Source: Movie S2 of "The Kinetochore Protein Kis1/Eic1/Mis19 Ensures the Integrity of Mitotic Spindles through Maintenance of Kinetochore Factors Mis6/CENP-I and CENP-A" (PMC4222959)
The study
The authors mutagenise fission yeast (Schizosaccharomyces pombe), pick temperature-sensitive mutants, and look at them under the fluorescence microscope to find genes that act in microtubule organisation. They then study one of these mutants, kis1-1, in detail. It grows at 25°C; 36°C is the restrictive temperature.

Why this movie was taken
It is part of the live imaging of mitosis in kis1-1; a companion movie shows a wild-type cell. This is a single kis1-1 cell kept at 36°C for 3–6 h, according to the caption. Green is GFP-Atb2 (alpha2-tubulin), which marks microtubules. Red is Sid4-CFP, which marks the spindle pole bodies (the yeast counterpart of centrosomes), shown in false colour. One panel, both colours merged; in this study the images are generally projections of z-sections. One frame per minute for 24 min, with the time printed as T=0 to T=24. Scale bar 5 µm.

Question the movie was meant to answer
How do the spindle microtubules and the spindle pole bodies behave over time in a kis1-1 cell at the restrictive temperature?

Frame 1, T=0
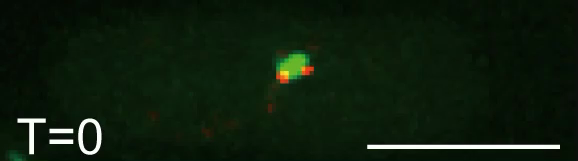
Fission yeast divides by closed mitosis. The two spindle pole bodies (SPBs), embedded in an intact nuclear envelope, nucleate microtubules into the nucleus. In normal cells, interphase cytoplasmic microtubules disassemble at mitotic entry, and the SPBs separate as microtubules from opposite poles overlap and are crosslinked and slid apart by kinesins and bundling proteins. Other microtubules attach to kinetochores, whose pull balances this outward push, so the spindle holds a short metaphase length before anaphase elongation. GFP-Atb2 and Sid4-CFP will show whether a kis1-1 cell at 36°C can build this bar, keep its poles at the ends and elongate it.

This cell is already in mitosis, probably early. Its polymerised tubulin is concentrated in one bright patch near mid-cell with no distinct cytoplasmic microtubules, and its SPBs have duplicated and separated by about 0.7 µm. The spindle is not a clear pole-to-pole bar: tubulin forms a stubby mass under 1 µm across, bulging to one side of the line joining the SPBs. That could mean poorly bundled microtubules, but a very young spindle seen in projection, or a small offset between the channels, could look similar. One frame cannot distinguish a defect from normal early assembly.

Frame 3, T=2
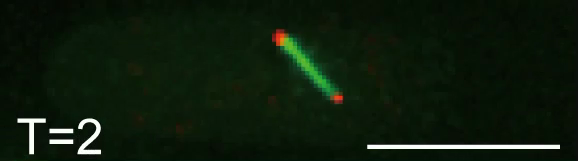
The cell has turned its compact tubulin mass into a bipolar spindle within two minutes, so kis1-1 can nucleate, bundle and push apart spindle microtubules at 36°C. The SPBs move from about 0.7 µm apart to 1.2 and then 2.2 µm (projected lengths, so minimum values), while the GFP-Atb2 bundle thins into a straight bar with a Sid4-marked pole at each end. This favours reading the earlier stubby mass as a young spindle rather than a lasting bundling failure.

The outward push probably comes from kinesin-5 (Cut7) sliding antiparallel microtubules while they grow in the overlap zone. It already looks fast. The companion wild-type cell, starting from a similar SPB distance, reaches only 1.4 µm at this time and keeps a thick, short spindle, and wild-type spindles elsewhere lengthen by about 0.4 µm per minute before anaphase and hold near 2 µm (PMC6765184, PMC6826280). A length of 2.2 µm alone is not abnormal, but the last gain of nearly 1 µm in a minute may mean weak restraint. The spindle lies oblique to the cell's long axis, which is common before anaphase. The next test is whether it holds this length; the chromosomes are unlabelled, so their attachment remains unknown.

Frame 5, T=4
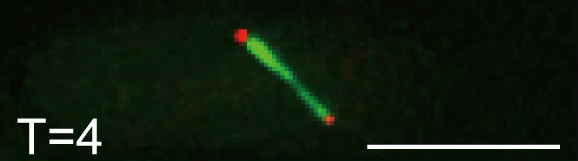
The spindle keeps elongating instead of settling at a short metaphase length. Its SPBs move from 2.2 to 2.7 and then 3.1 µm apart (projected), about 0.5 µm per minute, slower than the nearly 1 µm per minute just before. Outward sliding therefore exceeds any inward pull. The companion wild-type cell is still only about 0.9-1.3 µm long at T=3-4, and wild-type metaphase spindles elsewhere average about 2 µm (PMC6765184), so this spindle is already unusually long for its age.

The spindle has also become lopsided. GFP-Atb2 builds up in a thick segment on the side of the stronger Sid4 signal, while the bundle thins and dims just past the middle and recovers partly near the other pole. A weaker far half is already visible at T=3, so the asymmetry is not single-frame flicker. One pole probably carries more or longer microtubules, or the overlap zone is off-centre. Weak kinetochore attachment would give too little inward pull and could explain the excess length; it is a guess, as is early anaphase-like sliding, because chromosomes are unlabelled. The small gap at the brighter pole may be channel offset as the SPB moves, so it does not establish detachment.

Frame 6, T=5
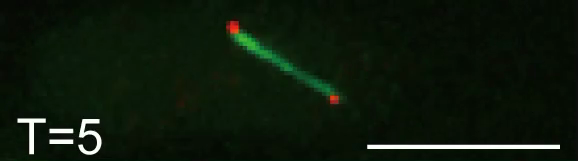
The spindle has stopped lengthening for this minute. Its SPBs stay about 3.2 µm apart (projected), after gaining roughly half a micrometre in each of the two previous minutes, so outward sliding and inward resistance are close to balance. If this is a plateau, it is more than twice as long as the companion wild-type cell's, though tilting out of the image plane could hide a little growth.

The spindle also swings about 9° toward the cell's long axis. The whole cell shifts slightly in the field, and relative to it most of the swing belongs to the pole of the thinner half. No astral microtubules are clear enough to credit with the turn.

The GFP-Atb2 bundle is thinner and dimmer, especially in the half toward the weaker pole, so the lopsidedness persists. Its total signal drops by about a third in this minute while the cytoplasm hardly changes, so microtubule loss is possible, although focus could contribute; bleaching is less likely. The bundle now meets the brighter pole, which argues against lasting detachment there.

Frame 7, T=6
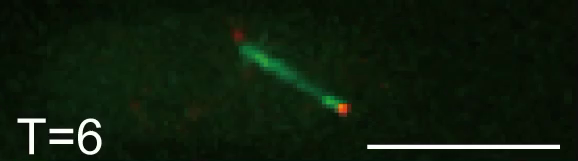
The spindle is holding its length for a second minute, with its SPBs 3.2-3.3 µm apart (projected) and its angle almost unchanged. This strengthens the case for a pause in which inward forces match outward sliding, but at a length well beyond the roughly 2 µm of wild-type metaphase spindles elsewhere (PMC6765184). Pull from attached kinetochores normally sets that shorter length, so here it may be weak; attachment is not visible. The spindle hardly moves within the cell, because the small shift seen in the field is shared by the cell outline.

Tubulin is less one-sided than before: a short, brighter GFP-Atb2 segment now sits beside the previously weak pole, leaving the dimmest stretch between it and the thicker segment in the other half. New or longer microtubules from that pole could do this, but the Sid4 brightness of the two poles has swapped as well, so tilt or focus probably contributes. Sid4 brightness therefore should not be used, as I did earlier, to call one pole intrinsically stronger.

A gap of roughly 0.3 µm has reopened at the now-dim pole. Channel offset during drift or faint microtubules could explain it, but its return makes a weak pole connection worth watching.

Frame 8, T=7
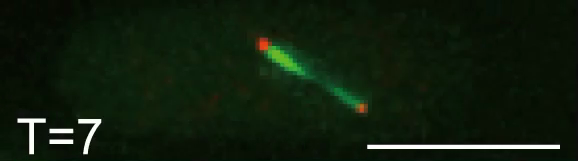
The spindle is still not elongating. Its SPBs are about 3.0 µm apart (projected), against 3.3 µm a minute ago, and its angle has hardly changed. The small loss could be tilt or a brief excess of inward pull, so it is not evidence of collapse. A third minute near 3 µm supports a balance of forces at an unusually long length. By now the companion wild-type cell has left its short plateau and is nearly 4 µm long in what looks like anaphase elongation, whereas this spindle stays put. Both poles shift about half a micrometre along the cell axis, but the cell outline moves the same way, so this is mostly movement of the whole cell.

The microtubules are strongly lopsided again: a dense GFP-Atb2 segment about 1 µm long lies beside one pole, then thins to a faint bridge before the other half. Because Sid4 brightness has also swapped back toward that pole, focus probably contributes, but the thicker segment keeps returning to this half. An off-centre overlap or more short microtubules from that pole could produce it.

Tubulin again nearly reaches that SPB, so the gap at T=6 was transient, weakening the case for lasting detachment.

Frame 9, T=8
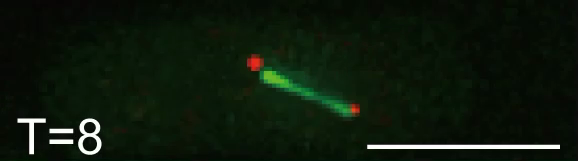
The spindle still does not elongate, so outward sliding remains roughly balanced by resistance for about a fourth minute. Its SPBs are about 2.9 µm apart (projected), barely less than before, and tilt could account for that difference. Instead, the spindle turns about 8° toward the cell's long axis. One SPB appears to swing by roughly half a micrometre while the other hardly moves, but the cell itself also shifts sideways, and once this is allowed for both poles take part. The spindle therefore rotates within the cell, probably with its nucleus, rather than pivoting on one anchored pole. No astral microtubules are clear enough to explain the turn.

The GFP-Atb2 bundle is more continuous: its dense segment has shortened to about 0.8 µm and the faint mid-spindle bridge is brighter. Redistribution or growth of microtubules could do this, as could a better focus, but the spindle is clearly not breaking in the middle.

A gap of about 0.3 µm returns at the swinging pole. Tubulin is displaced to the same side of both SPBs, so movement between channel exposures probably explains much of it, and detachment remains unproven.

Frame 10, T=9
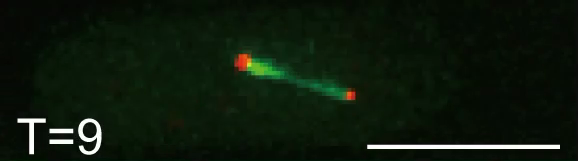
The spindle stays near force balance for about a fifth minute: its SPBs are still about 2.9 µm apart (projected), so it is neither elongating nor collapsing. It turns roughly another 8° toward the cell's long axis. Both poles move by 0.3-0.4 µm in the field, but part of this is the whole cell shifting; within the cell it is mainly the pole of the dimmer half that swings. Because length is preserved, the spindle is probably being carried round with its nucleus, still without clear astral microtubules to explain the turn.

The GFP-Atb2 bundle is again markedly uneven. A dense segment of about 1 µm adjoins the same pole as before, while the middle fades to a faint bridge and the far half stays dim. The continuity seen at T=8 did not last, but the repeated return of this asymmetry favours a real excess of microtubules on that side, perhaps short ones or an off-centre overlap. Focus could still exaggerate it.

Tubulin now overlaps that pole's Sid4 signal, so the gap at T=8 was not a lasting detachment.

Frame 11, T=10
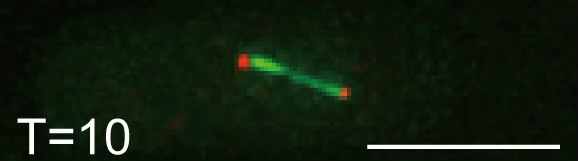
The spindle is slowly shortening rather than simply holding its length. Its SPBs are now about 2.7 µm apart (projected), down from 2.9 µm a minute ago and 3.3 µm at T=6. I treated each loss as small enough to ignore, but together they make a trend, so "balance" was too static a description. Inward force may slightly exceed outward sliding, through kinetochore pull, minus-end-directed kinesin-14 motors or a weakening overlap zone. A tilt of roughly 35° could also hide that much length, so a real loss of outward force is not shown.

The turning has stopped, with the spindle's angle unchanged, and most of the shortening comes from the pole beside the dimmer half moving inward.

The microtubules still run continuously between both poles. The dense GFP-Atb2 segment persists beside the same SPB, but the opposite half is somewhat brighter, so the imbalance is milder. No bending, breakage or lasting pole detachment accompanies the shortening.

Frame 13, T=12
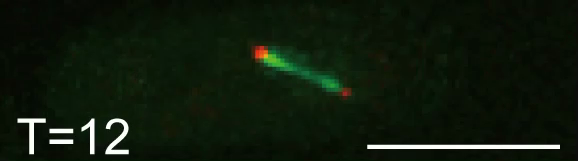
The spindle has lost more length, mostly in the first minute. Its SPBs go from 2.7 µm apart to about 2.4 µm and stay there (projected), a quarter below the maximum at T=6. Explaining all of that by tilt now needs about 40°, so a genuine net inward force is more likely, though unproven. Simple lack of kinetochore pull would not shorten a spindle, so some other loss of outward force is needed, such as weak sliding, a shrinking overlap or strong kinesin-14 activity. A kinetochore fault is not excluded: fission yeast that cannot recruit the microtubule regulator Dis1 to kinetochores also collapse their spindles (PMC4294777).

The far pole moves inward in the first minute. In the second, both poles shift the same way together with part of the cell, and the pole beside the dense microtubules ends slightly further in. The spindle also turns about 8° away from the cell axis, partly undoing its earlier alignment, so it is wobbling rather than orienting for anaphase.

GFP-Atb2 stays densest beside the same SPB, with a smaller bright patch near the other and a thin but continuous middle. The bundle remains straight, with no anaphase elongation.

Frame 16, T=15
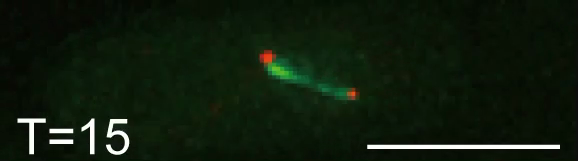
The spindle has stopped shortening and stalls as a short bipolar structure. Its SPBs stay 2.3-2.4 µm apart (projected) throughout these three minutes, so the inward and outward forces are nearly balanced again, at a shorter length than before. The companion wild-type cell began its long elongation at T=5-6 from a similar starting stage and is about 10 µm long by T=14, so the absence of elongation here at T=15 is a clear delay. The spindle checkpoint, responding to faulty kinetochore attachment, could cause it, but neither is visible here.

The microtubules remain densest beside the same SPB, while the middle thins from T=14 and the far half is dimmer by T=15. The bundle's total GFP-Atb2 signal is now only about half its level at T=4, with little change in the cytoplasm, so polymer is probably being lost rather than bleached. A sparse overlap zone would offer motors little to push on. By T=15 the bundle also looks slightly bowed and offset from the densely populated pole; this could be bending or a loosened connection, but channel offset remains possible.

The spindle jumps about half a micrometre and returns together with the cell outline, so this is the whole cell moving in the field.

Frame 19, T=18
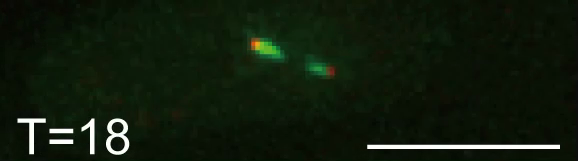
The spindle is losing the microtubules that join its two halves, and its stall gives way to renewed shortening. Its bundle is still continuous at T=16, only a trace bridges the middle at T=17, and by T=18 about 0.6 µm between the halves has no detectable GFP-Atb2. Tubulin remains bright at both poles, so each SPB still carries microtubules. This selective loss is hard to blame on bleaching or focus, though a few microtubules below detection could persist.

The SPBs draw closer as the bridge fades, from 2.4 to 2.3 and then 2.1 µm (projected). Without antiparallel overlap, kinesin-5 has little to push on, so residual kinetochore pull or nuclear-envelope tension may bring the poles in. The overlap probably failed through microtubule shortening or lost crosslinking. Anaphase would normally drive the poles apart, so this looks more like breakdown.

The dense segment meets its SPB at T=16 and T=18, weakening my suggestion at T=15 of a loosened pole connection.

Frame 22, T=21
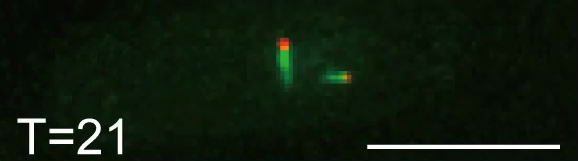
The spindle has come apart into two independent half-spindles, each a microtubule bundle attached to its own SPB. At T=18 the halves were still roughly in line; by T=19 they meet at a wide angle, about 120°, and by T=21 they stand nearly at right angles, with no GFP-Atb2 detected across about 0.9 µm between their tips. A stiff overlap would keep them collinear, so this strengthens the case for a real break, although at T=19-20 a very faint, bent link was still possible.

Total microtubule signal is only about half of its early maximum, so much polymer has gone since T=4, but it falls no further during these three minutes: both arms remain about 0.7-1.1 µm long. Loss has therefore been selective, sparing the pole-proximal microtubules and removing the overlap or its crosslinking. Elsewhere in fission yeast, CLASP (Peg1) bundles pre-anaphase spindles, and its mutants have very weak tubulin between the poles and collapse, whereas Ase1 matters mainly in anaphase (PMC6826280). Those mutants rarely reach 2 µm, so this cell does not simply copy that defect. The arms probably pivot freely with their SPBs.

SPB separation rises to 2.4 µm before falling to 1.8 µm (projected), so the renewed shortening I described at T=18 is not steady, as expected once poles drift without a rigid strut.

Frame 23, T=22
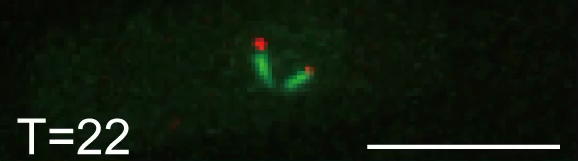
The broken spindle folds further, its two half-spindles swinging into a V of roughly 75° while their poles draw together. The SPBs fall from 1.8 to about 1.4 µm apart (projected), less than half their maximum, as expected when no rigid strut resists inward forces. Both move the same way along the cell, by about 0.6 and 1.0 µm, but the cell outline jumps by about half a micrometre too. Within the cell, then, one SPB hardly moves while the other swings toward it by about 0.5 µm.

The arms' free ends approach from about 0.9 to 0.4 µm apart, with faint GFP-Atb2 between them. That could be a few linking microtubules, chance proximity or blur, so "independent" at T=21 was too firm. Even if linked, such an angled junction is not a restored antiparallel overlap that could drive the poles apart.

Each arm persists at 0.8-1.0 µm with similar brightness, so both poles still support microtubules. The narrow gap at the longer arm's SPB may again be channel offset.

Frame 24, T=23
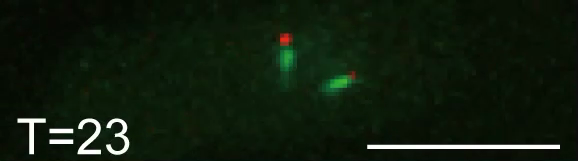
The two half-spindles separate again, so the closeness at T=22 was temporary rather than the start of a collapse. The SPBs go from about 1.4 to 2.0 µm apart (projected), and the arms' free ends from about 0.4 to 1.0 µm, with no GFP-Atb2 detectable between them. That weakens my suggestion of linking microtubules at T=22; chance proximity or blur now looks likelier.

Antiparallel sliding cannot easily explain the poles parting, because the arms share no visible overlap and point toward the same side of the cell, about 60° apart. Both SPBs move back along the cell, by about 0.6 and 1.2 µm, reversing the previous minute. The cell outline returns by roughly 0.7 µm as well, so the excess belongs mainly to one SPB, which swings about 0.5 µm away again along the cell. It is probably carried by movement of the nuclear envelope that holds it, or the nucleus turns and changes the projected distance.

Each SPB keeps its microtubules, but one arm's outer part has dimmed to a faint tail, through microtubule loss or tilt out of focus. There is still no anaphase elongation.

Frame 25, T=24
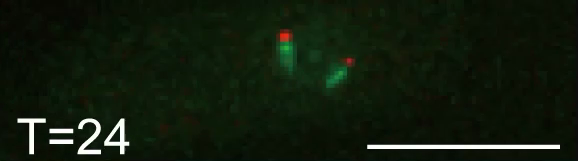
The broken spindle does not repair itself, and the movie ends with two separate half-spindles and no anaphase. The SPBs slip from 2.0 to about 1.8 µm apart (projected), one moving roughly 0.4 µm and the other only about 0.1 µm in the field. The arm on the former SPB swings about 20° with it, leaving the two arms about 55° apart. Their free ends stay about 1 µm apart with no GFP-Atb2 joining them, further weakening the idea of a link at T=22.

Each SPB still carries microtubules 0.7-0.8 µm long, although the swinging arm is dimmer, through microtubule loss, focus or bleaching.

Across the movie, this kis1-1 cell could separate its SPBs and build a bipolar spindle at 36°C, but could neither hold it at a short metaphase length nor maintain it. The spindle first became longer than the companion wild-type cell's at the same early times, then shortened as microtubules thinned in its middle, and finally lost its middle. Failure of the antiparallel overlap or its crosslinking is probable as the last step; faulty kinetochore attachment could lie behind the early excess length, but remains unseen.

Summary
Fission yeast keeps its nuclear envelope during mitosis. Its spindle pole bodies (SPBs) are pushed apart by motors sliding overlapping antiparallel microtubules, while kinetochore microtubules and minus-end-directed motors resist. In this kis1-1 cell at 36°C, a compact tubulin mass at T=0, with SPBs 0.7 µm apart, became a straight bipolar spindle of 2.2 µm by T=2 and 3.1-3.3 µm by T=4-6. That is early and long: the companion wild-type cell, starting at 0.8 µm, held a thick spindle of 0.8-1.4 µm until T=5, then elongated at about 1 µm per minute to 10 µm by T=14. The mutant spindle never entered such elongation. It shortened to about 2.7 µm at T=10 and 2.4 µm at T=11-12, then stalled until about T=16, while its GFP-Atb2 signal fell to roughly half its peak. Its middle thinned to a trace at T=17, and a 0.6 µm gap without detectable GFP-Atb2 separated the halves at T=18. The halves then lost alignment (T=19-21) and pivoted with their SPBs, which drifted 1.4-2.4 µm apart until T=24. Force balance therefore failed first toward excess length, then toward collapse, together with the microtubule connection between the poles. Lengths are projected, so tilt may exaggerate some shortening.

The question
The movie answers the question clearly for this cell, but only partly for the cause. The SPBs separate and a bipolar spindle forms, then quickly overshoots the wild-type companion's short plateau (T=0-6). It shortens (T=7-12), stalls without anaphase elongation (T=13-16) and breaks in its middle (T=17-18). Afterwards each SPB keeps a short microtubule bundle, and the two bundles swing independently without reconnecting (T=19-24). T=4, T=6, T=10, T=18 and T=24 show the sequence best. The wild-type companion shows that 36°C alone need not do this, but one cell of each cannot show how typical it is; more cells and a kis1-1 cell at 25°C are needed. Chromosomes and kinetochores are unlabelled, so the primary defect remains unknown.

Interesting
1. The spindle was too long before it was too short. Wild-type metaphase spindles at 36°C average about 2 µm and lengthen by about 0.4 µm per minute before anaphase (PMC6765184); this one gained 0.5-0.95 µm per minute to reach 3.3 µm. Too little kinetochore pull could cause the overshoot and leave a thin overlap that later fails; in cells lacking both kinesin-8 function and Dis1, prolonged pre-anaphase elongation also ends in spindle breakage (PMC6765184). I am fairly confident of the excess length, not of the cause. Kinetochore and centromere markers, with SPB tracking in three dimensions, would test it.

2. Microtubules repeatedly concentrated beside one SPB and stayed sparse in the middle, well before rupture. The poles may nucleate unequally, or the overlap may lie off-centre. Confidence is low to moderate, because Sid4 brightness also fluctuated with focus. Imaging Cut7 and CLASP (Peg1), which acts on pre-anaphase spindles where Ase1 does little (PMC6826280), would locate the overlap in many cells.

3. The half-spindles persisted for at least six minutes after separation, and no clear interphase array formed. The cell may remain in mitosis, perhaps checkpoint-arrested, with microtubules stabilised near the poles. Persistence is fairly certain; arrest is a guess. Following Mad2 and cyclin B (Cdc13), deleting mad2, and photobleaching the arms would test arrest and microtubule turnover.

